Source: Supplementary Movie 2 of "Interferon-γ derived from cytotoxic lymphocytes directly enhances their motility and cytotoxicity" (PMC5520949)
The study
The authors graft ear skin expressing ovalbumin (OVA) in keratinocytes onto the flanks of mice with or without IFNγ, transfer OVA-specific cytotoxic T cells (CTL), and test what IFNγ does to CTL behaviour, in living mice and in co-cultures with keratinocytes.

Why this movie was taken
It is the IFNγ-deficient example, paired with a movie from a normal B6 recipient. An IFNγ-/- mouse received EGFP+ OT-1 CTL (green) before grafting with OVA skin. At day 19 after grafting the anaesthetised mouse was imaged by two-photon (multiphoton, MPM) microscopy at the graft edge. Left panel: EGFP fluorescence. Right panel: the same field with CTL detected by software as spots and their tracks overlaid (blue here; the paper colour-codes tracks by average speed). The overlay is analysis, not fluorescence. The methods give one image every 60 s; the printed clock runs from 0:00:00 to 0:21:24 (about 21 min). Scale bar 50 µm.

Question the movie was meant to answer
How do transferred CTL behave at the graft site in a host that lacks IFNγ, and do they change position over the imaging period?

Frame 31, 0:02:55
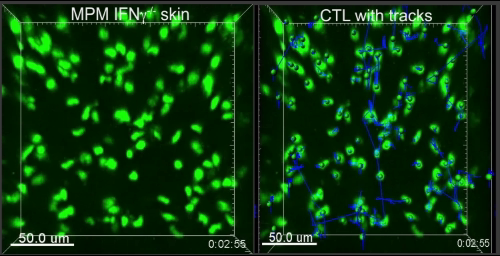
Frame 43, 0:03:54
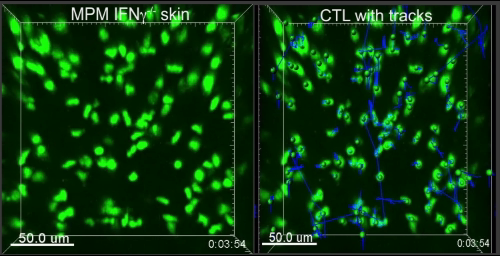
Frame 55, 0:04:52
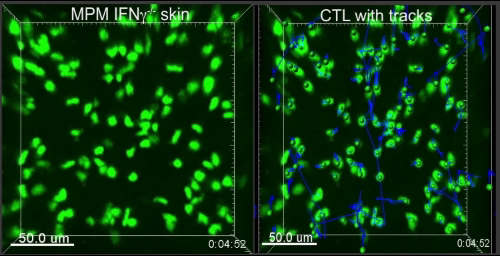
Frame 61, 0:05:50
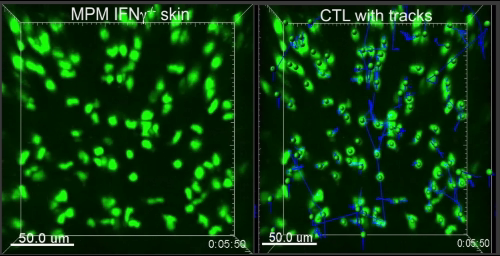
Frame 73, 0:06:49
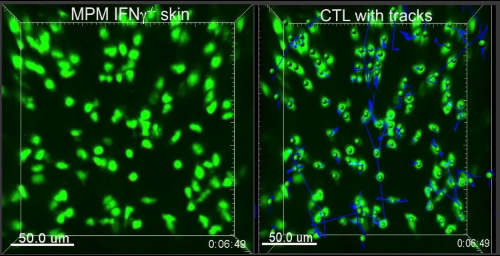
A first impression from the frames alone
One CTL passes its body back and forth between two fixed sites through a narrow bridge. Seen: two small lobes about 6 µm apart recur at about 0:02:55, 0:06:49, 0:12:39 and 0:16:32. Between these times most of the signal occupies one site or the other, alternating, and a faint extension can precede a transfer. At the end a faint lobe is again visible on the vacated side. Inference: one cell may be squeezing repeatedly through the same gap. CTL squeeze through small pores in matrix, but repeated reversal suggests that neither side favours onward travel. Two cells alternately entering focus remain possible.

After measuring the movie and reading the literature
One T cell shuttles between two neighbouring spots
In healing skin of a mouse lacking interferon-gamma, one killer T cell appears to shift most of its body back and forth twice, over 21 minutes, between two fixed spots less than a cell's width apart.

One cell in one movie behaves as the reader described. Whether a nucleus crosses, and whether there is a gap, cannot be tested here: the movie has no nuclear label, no z-stack and no matrix or target-cell signal.

What is seen: at the left of the upper group, a CTL sits at one site, shifts to a second about 5.6 µm away, returns, and repeats. The file holds 23 real time points. The two sites' signals mirror each other (r = -0.88), each varying by 47% and their sum by 13%. The chance of so strong an opposition in phase-randomised data is 0.003. All 4 of 4 transfers, at 2:55, 6:49, 12:39 and 16:32, pass through two joined lobes. Neighbours hold still, and field movement is too small and across the axis.

What speaks against a simple transfer: the right site never falls below about 29% of its peak, while the left empties. Total signal is 16.1k with the cell on the left and 13.5k on the right, and it climbs over the movie. Right falls by only 0.67 for each unit gained on the left. A dim second body on the right, or display saturation, could explain this. Two-lobed frames also occur at the end without a transfer.

One cell moving most of its body remains the best account (about 80%). Two cells would need to alternate exactly through four switches (about 10%). The authors' overlay also draws one short segment across both sites. The neck is dimmer but not measurably thinner than the lobes, so a pore is a guess.

I first wrote that rocking is widespread, and have narrowed that. A scan finds 27 exchanging sites against 0-2 under time shift, but only 8 of 27 look like one isolated cell that leaves both sites in turn. The target is isolated throughout but fails that test because of its residue. The B6 movie gives 0-1 sites, but it is rendered differently, so nothing follows about IFNγ.

The passages of the paper that I read, and Fig. 2, report displacement, length and speed only. The nearest known result is back-and-forth movement of effector CD8 T cells in inflamed lung for tens of minutes (PMC5647329). Hopping between two basins is known on engineered patterns (PMC12392504). What is left as new is one skin CTL with reciprocal signal at two fixed sites: a new case of a known kind, from one cell.

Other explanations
1. Two cells alternately brightening at different depths (about 10%). For: right-hand residue, imperfect conservation. Against: exact anti-phase over four switches with joined lobes at each.
2. One shuttling cell plus a dim, separate body fixed at the right (about 25%, within the one-cell reading). For: it would explain the residue and the late rise in the sum. Not separable without z.
3. Anchored cell whose cytoplasm rocks or whose protrusion swells while the nucleus stays (about 20%, also within the one-cell reading). Against: the left site empties almost fully, which suggests the nucleus leaves it. Needs a nuclear label.
4. Tissue motion, breathing or drift (under 2%): neighbours do not move with it.
5. Video or splice artefact (under 2%): repeated frames are accounted for.
6. Contact with a target cell rather than a gap: not testable, targets unlabelled.

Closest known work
Nearest: PMC5647329 (passages opened). Effector CD8 T cells in inflamed mouse lung; 'some T cells moved back-and-forth for tens of minutes'. Same: repeated reversal, confined, minutes scale. Left as new: two fixed sites 5.6 µm apart with reciprocal body signal, in skin; one cell.
PMC12392504 (passages opened): persistent hopping between two basins over a narrow bridge; cancer cells on engineered patterns, and a model.
PMC6581778 (passages opened): lymphocytes with hourglass shape crossing endothelium, and a video of one reversing; no repeated passage in the passages read.
PMC7387409 (passages opened): OT-1 CTL with confined movement in a skin-flap tumour; no two-site shuttle in the passages read.
PMC9715433 (passages opened): shared transmigration sites; no reversal in the passages read.
PMC4504024 (opened): no match for hesitant or oscillating motion.
PMC3145149 could not be opened.

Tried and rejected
First report's claim that rocking is widespread: narrowed. The scan gave 27 sites against 0-2 under time shift, but only 8 of 27 are both mostly isolated as one cell-sized object (at least 85% of time points) and empty to 10% or less at both sites (my cutoffs, chosen after seeing the values). Others are neighbours, shape change or merged blobs. The target itself is isolated at all 23 points but fails the emptying cutoff on the right. None of the others checked in a check had a two-lobed frame at the target's depth in step with each transfer by my reading; this was not scored formally.
The time-shift null breaks pairing in general, so it does not separate shuttling from ordinary shape change.
First report's permutation p < 1/20,000 ignored autocorrelation; replaced by p = 0.003.
A loose first scan (63 hits) and a valley test on a wrong axis were discarded; a check returned nothing and was rerun.
B6 comparison is not used for any IFNγ claim.

